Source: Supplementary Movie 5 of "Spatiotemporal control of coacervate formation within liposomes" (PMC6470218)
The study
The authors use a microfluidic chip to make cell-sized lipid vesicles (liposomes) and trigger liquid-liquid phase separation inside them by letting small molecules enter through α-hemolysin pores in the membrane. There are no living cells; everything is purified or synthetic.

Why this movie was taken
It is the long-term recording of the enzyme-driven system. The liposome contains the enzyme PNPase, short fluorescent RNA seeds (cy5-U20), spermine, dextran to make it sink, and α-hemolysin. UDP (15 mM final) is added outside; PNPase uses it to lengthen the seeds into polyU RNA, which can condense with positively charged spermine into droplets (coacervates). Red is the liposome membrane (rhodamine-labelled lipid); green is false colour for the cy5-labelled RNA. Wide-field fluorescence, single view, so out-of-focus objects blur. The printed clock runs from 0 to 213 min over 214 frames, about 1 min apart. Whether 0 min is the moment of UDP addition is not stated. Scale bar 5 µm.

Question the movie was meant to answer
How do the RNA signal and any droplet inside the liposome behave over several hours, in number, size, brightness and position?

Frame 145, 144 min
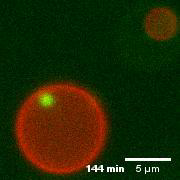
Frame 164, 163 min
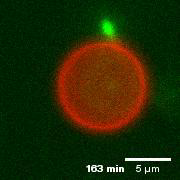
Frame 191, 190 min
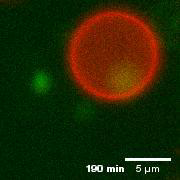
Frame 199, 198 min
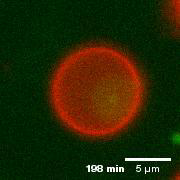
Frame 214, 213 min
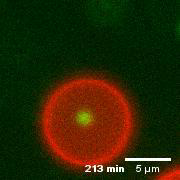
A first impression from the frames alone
The coacervate comes off the wall after about three hours and floats in the lumen. Seen: until about 178 min the droplet is compact at the rim, and its blur widens as it projects nearer the vesicle centre, as for a body held near a curved wall. From 179 min it is often compact well inside (181, 191, 211 and 213 min; only a 3 µm haze near the centre at 200 min), while the membrane keeps its equatorial diameter. Known: spermine and nucleotides are small enough for α-hemolysin pores, and PNPase can run backwards on phosphate. Inference: slow spermine loss, a changed RNA:spermine ratio or RNA shortening could recharge the droplet and release it. A weakening dextran depletion attraction is another option. The background describes no such late change. One vesicle only.

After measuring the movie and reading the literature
RNA droplet leaves vesicle wall after three hours
In the one artificial cell filmed, an RNA droplet stayed against the inner face of the membrane for three hours and then, within a minute or two and with no visible trigger, came off and wandered through the interior.

This rests on one vesicle and one event. The tests that would name a cause (many vesicles, z-stacks, dextran and enzyme controls, RNA length) cannot be run on this footage.

The authors describe this RNA/spermine droplet as diffusing freely. The pixels show two regimes. For 179 minutes the droplet roams the inner surface. Whenever it is sharp it is near the rim: none of 39 sharp views lies inside 0.72 of the vesicle radius. From frame 180, six of eight do. Early on, when it projects nearer the centre, it is blurred by about the amount expected for a body on the top or bottom wall. It visits all latitudes, so it is neither pinned nor simply sedimented.

Blur-derived depth has its best change point at frame 180, beyond any of 2000 shuffles, and late positions are compatible with a uniformly filled ball. Ring radius and width are unchanged in the key frames, and there is no jump or background step. Some measurements are less tidy. The depth scale was calibrated on the early frames. Thirty early frames could not be fitted, and six of 75 moderately sharp early views lie further in, so brief early excursions are possible. Before release the droplet shows no flattening.

The cause is open. Spermine was 49.4 mM in all solutions, so the first reader's spermine leak is unlikely. On liposomes without charged lipid, spermine/polyU droplets did not wet; the early attachment is therefore the odd state. In Movie 4, without dextran, the droplet is in mid-lumen in 15 of 34 sharp views after frame 50. A dextran-mediated attraction that later weakened is a lead, but UDP, sucrose and age differ, the authors find dextran slightly enriched around pLL/ATP droplets, and the pLL/ATP droplet of Movie 3 stays off-centre although its recipe seems to lack dextran. RNA shortening by PNPase could change charge. The wall gap widens by about 0.35 µm before release, but saturation and a non-monotonic sharpest subset weaken this, and blur-based depth shows no trend. A broken mobile tether also fits.

The paper does not report the change in the text, captions, Fig. 3 or Supplementary Fig. 7. Composition-driven wetting of the same droplets is known. What is new is an untriggered, late change inside a vesicle, seen once: a new case of a known kind.

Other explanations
(a) RNA shortening or a changed RNA:spermine ratio altering droplet charge, about 25%. For: the paper invokes PNPase exoribonuclease activity; integrated signal falls by about 19% from the first 30 min to 151-179; ratio tunes wetting on DOTAP liposomes. Against: bleaching could explain the loss, which does not continue after release (36.4k, then 38.4k); lumen green does not rise above background; no charge or length readout.
(b) Spermine loss through pores, the first reader's idea, about 5%. Against: 49.4 mM spermine in inner, outer and exit solutions.
(c) Rupture of a mobile local tether (defect, octanol residue, lipid strand), about 20%. For: abrupt, single vesicle. Against: the droplet roams the wall before release, which excludes only a fixed pin. A red bump touches the vesicle at frame 177; similar contact at frame 173 released nothing.
(d) Focus or projection artefact, about 5%: ring radius and width unchanged in key frames.
(e) Chance run of an always-free droplet, <1%: 0/39 versus 6/8.
(f) Gravity, unlikely: early droplet sharp at the equatorial rim and spread over latitudes.
The remainder is causes not considered.

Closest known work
Nearest: PMC9354246 (opened, passages). Same droplet chemistry; wetting ranges from none to complete with DOTAP fraction, and varies with spermine:polyU ratio on DOTAP liposomes; no interaction at 0% DOTAP. Differs: droplets added outside, compositions set by hand, no spontaneous release in time. It makes the late free state the expected one on near-neutral DOPC. What is left as new: an untriggered wall-to-lumen change after about 3 h, inside a vesicle, n=1.
PMC10203268 (opened, passages): dewetting, partial and complete wetting set by salinity or lipid charge, mainly glycinin; final morphology stable for hours. Differs: imposed changes, outside droplets.
PMC11187966 (not opened, abstract): light-driven reversible engulfment.
PMC7187140 (not opened, abstract): pH-reversible coacervation in vesicles, formation and dissolution.
PMC5601218 (not opened, abstract): coacervates encapsulated in liposomes.

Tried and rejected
Focal shift; vesicle swap or splice near 179 (re-centrings are at frames 6, 19, 35, 65, 87, 145); brightness or medium step; early mid-lumen fits at 59 and 63, which are misfits to the central spot of broad haze; vesicle contact as trigger. Flattening against the wall: aspect 1.01 early, 1.03 later, no trend, so no visible contact-angle change; this gives no support to partial wetting before release. The first Movie 4 fit failed on the bright lumen and was replaced; its faint detections are approximate. Eight literature searches of titles and abstracts showed no spontaneous late release in a lumen; this is a limited search.

